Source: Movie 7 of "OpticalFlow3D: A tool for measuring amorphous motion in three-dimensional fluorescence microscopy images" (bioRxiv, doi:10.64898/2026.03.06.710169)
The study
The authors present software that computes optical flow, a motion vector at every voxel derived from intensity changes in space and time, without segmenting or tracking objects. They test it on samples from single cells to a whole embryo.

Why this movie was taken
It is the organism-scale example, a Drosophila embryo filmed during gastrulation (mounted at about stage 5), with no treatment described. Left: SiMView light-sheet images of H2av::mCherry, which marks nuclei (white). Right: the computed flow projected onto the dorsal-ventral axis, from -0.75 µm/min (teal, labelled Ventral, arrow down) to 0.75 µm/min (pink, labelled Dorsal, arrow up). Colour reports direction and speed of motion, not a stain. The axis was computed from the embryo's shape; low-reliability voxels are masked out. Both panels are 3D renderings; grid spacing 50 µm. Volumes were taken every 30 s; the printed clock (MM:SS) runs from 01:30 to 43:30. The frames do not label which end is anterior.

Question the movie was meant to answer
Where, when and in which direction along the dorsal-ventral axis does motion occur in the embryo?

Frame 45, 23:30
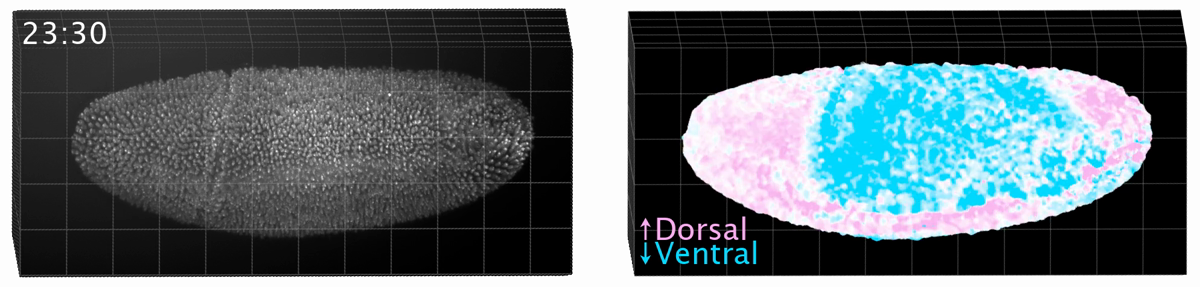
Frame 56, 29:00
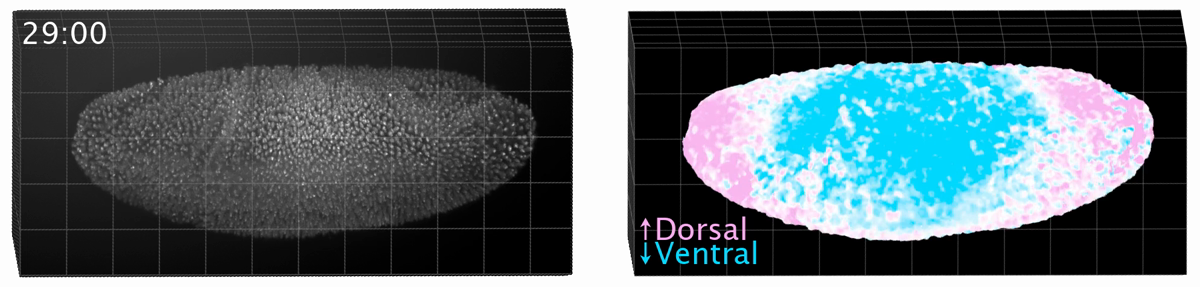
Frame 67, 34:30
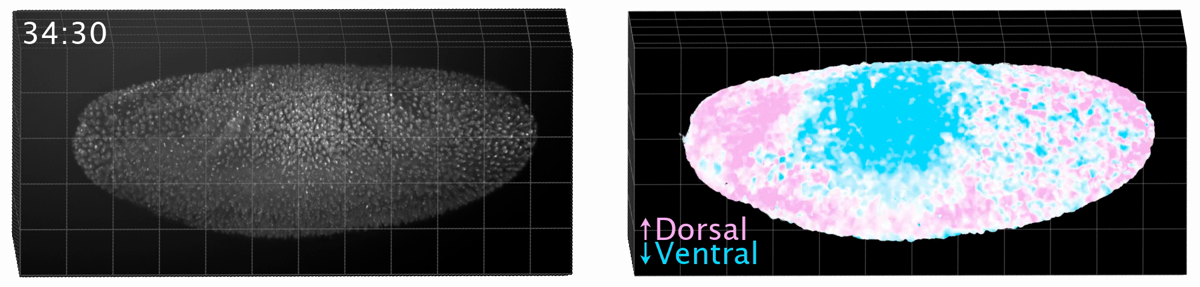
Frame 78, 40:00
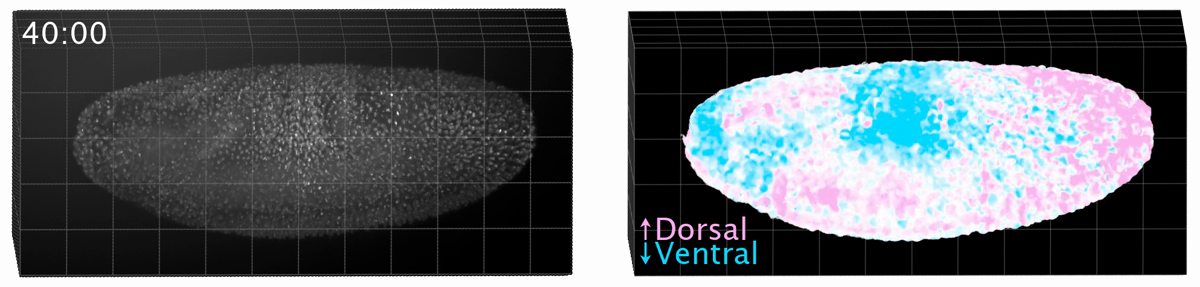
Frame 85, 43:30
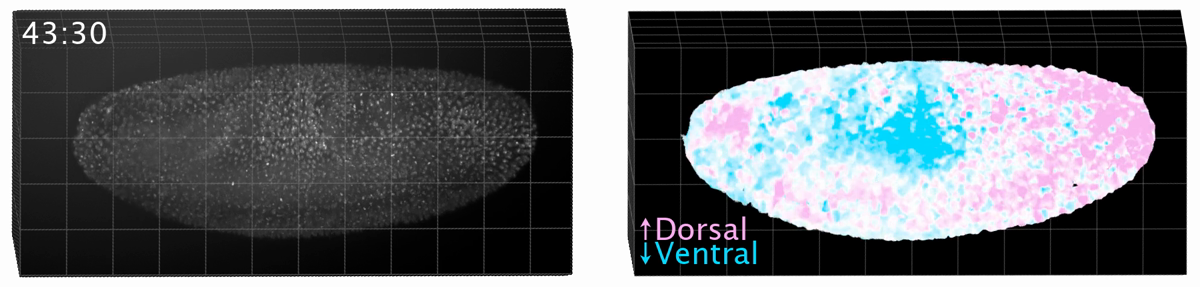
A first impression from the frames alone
Head direction reversals seem to start at the cephalic furrow and travel to the anterior tip. Seen: around 21:30 the head's ventral motion has faded beside the furrow while the anterior tip still moves ventrally. At 23:00 dorsal motion is strongest just ahead of the furrow, and by 24:00 it fills the head. Dorsal motion rebuilds next to the furrow at 31:30-33:30 and lies farther forward by 34:30. Ventral motion then appears beside the furrow at 36:00-37:30 and reaches the tip by 39:30-40:00. Inference: the furrow, or trunk tissue pushing on it, may send successive mechanical phases forward. The phase crosses the head in a few minutes, faster than nuclei move, so it would not be transported tissue. The notes treat the reversals as separate events with unknown causes and do not identify a shared origin. Yolk displacement or head mitotic domains could mimic this order.

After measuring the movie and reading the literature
Head flow turns near the fold first
In this one fly embryo, head tissue changes from moving downward to moving upward about a minute earlier beside the head fold than at the tip, as a short-lived swirl forms across the front half, but whether the fold sends this or the later, less consistent changes forward is untested.

What cannot be tested comes first: this is one embryo, Movies 8 and 9 show the same one, and there are no furrow-less or division-less embryos. Order can be measured; its cause cannot.

The head does reverse. Between 20:30 and 24:30 its lateral tissue goes from about 0.3-0.4 µm/min ventral to 0.4-0.5 µm/min dorsal. The same reversal appears in flow recomputed from the raw nuclei, and the outline is stable. Tissue beside the cephalic furrow turns about 1-1.4 min before the tip. The furrow-first slope is found in 8 of 8 bands of the displayed flow. In raw flow it is negative in 7 of 8 but clear in only 4 of 8, and one band is reversed. Anterior to x=750 raw bands split 4 to 4. So there is a lead near the furrow, in the mid-lateral head; steady travel to the tip is not established. The delay spans about two volumes.

The later events are less certain, and recounting corrected me. For the dorsal rebuild at 31-35 min, displayed flow is furrow-first in 6 of 8 bands but raw flow in only 3 of 8. For the ventral turn at 36-40 min, displayed flow is furrow-first in 8 of 8, raw in 4 of 8; both agree in y124-153. The path is broken in the two upper bands (7 of 12 columns never turn ventral) but nearly continuous in y124-173. The first reader's order therefore holds for events 1 and 3 mid-laterally.

For event 1, the best account is a change of embryo-scale flow. From 23:30 to 29:30, in 13 of 13 volumes, the ventral head moves forward, the front dorsally, the dorsal head backward and the trunk ventrally. I chose these four regions after viewing the movie. Published work describes the change from ventral-furrow flow to germband-extension flow with two anterior vortices (PMC5843464); matching ours to one of them is inference. The swirl is brief: the ventral head moves posteriorly again in 15 of 15 volumes after 36 min, so it does not explain the later events.

Dividing cells may contribute later. Near-furrow nuclei lose texture from 30 min while a trunk control does not, and mitotic domains are known to deform the head (PMC12527948). But bright-spot counts fell, and the tip turns with little texture loss, so this is unproven.

The source paper shows the dorsal-moving head at 26:30 (Fig. 6B); the passages read do not discuss its timing. What is left as new is a small furrow-side lead. A furrow that paces the head is possible, at about 18%.

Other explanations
1. Furrow, or trunk pushing on it, sends phases forward: about 20% (raised from 8%). For: furrow-first slopes, shown 8 of 8 bands for events 1 and 3; raw 4 of 4 mid bands (y114-153) for both events, although event 3 in y114-123 has no rank order (0.06). Against: raw is not consistent outside those bands; event 2 disagrees between measures; slopes differ between events, so no single speed; path broken in the upper bands. Timing order alone does not show a furrow origin.
2. Shared acceleration over a standing velocity gradient as sole cause: about 10%. The tip starts more ventral, but half-rise, which ignores offset, still lags.
3. Roll, tilt or drift: under 3%. Stable outline; head and trunk move oppositely.
4. Flow artefact from dividing nuclei changing shape and brightness: about 25% for a substantial part of events 2 and 3, where shown and raw flow disagree most; under 3% for event 1 as a whole.
5. Furrow and trunk tissue moving forward: the boundary shifts from x about 805 to 765 between 24 and 29 min, changing what lies beside the furrow. Likely contributor to event 2.

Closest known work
NEAREST: PMC5843464 (Streichan 2018; passages opened). Whole-embryo flow goes through pre-ventral-furrow, ventral-furrow and germband-extension fields, the last with four vortices, two anterior. Same: phase switch and anterior rotation. Differs / left as new: the order of reversal within the head and the lead of about 1 min beside the furrow, not found in the passages read; its figures were not viewed.
PMC12527948 (Vellutini 2025; passages opened): mitotic domains first appear on the head 20 min after gastrulation and deform tissue locally; with germ band extension they compress the head-trunk boundary. Differs: strain and folds, not DV velocity order.
PMC9262390 (Camuglia 2022; passages opened): head mitotic domains feel ventral-furrow forces; MD5 lies just anterior to the cephalic furrow. Differs: spindle orientation.
PMC4846315 (Rauzi 2015; passages opened): lateral displacement to ventral in the central embryo. Differs: head not quantified in the passages read.
PMC12527943: opening of abstract only.

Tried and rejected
Zero-crossing alone (confounded by offset; raw zero-crossings in y154-172 run from 22.3 min at the tip to 23.4 near the furrow, opposite to the claim). Bright-spot counts as mitoses (fell, not rose). Raw AP half-fall (many failed fits). Automatic grid detection (failed). My first-report claims that event 2 shows no progression, that event 3 always skips tissue, and that the swirl persists were not borne out by a check and are withdrawn.

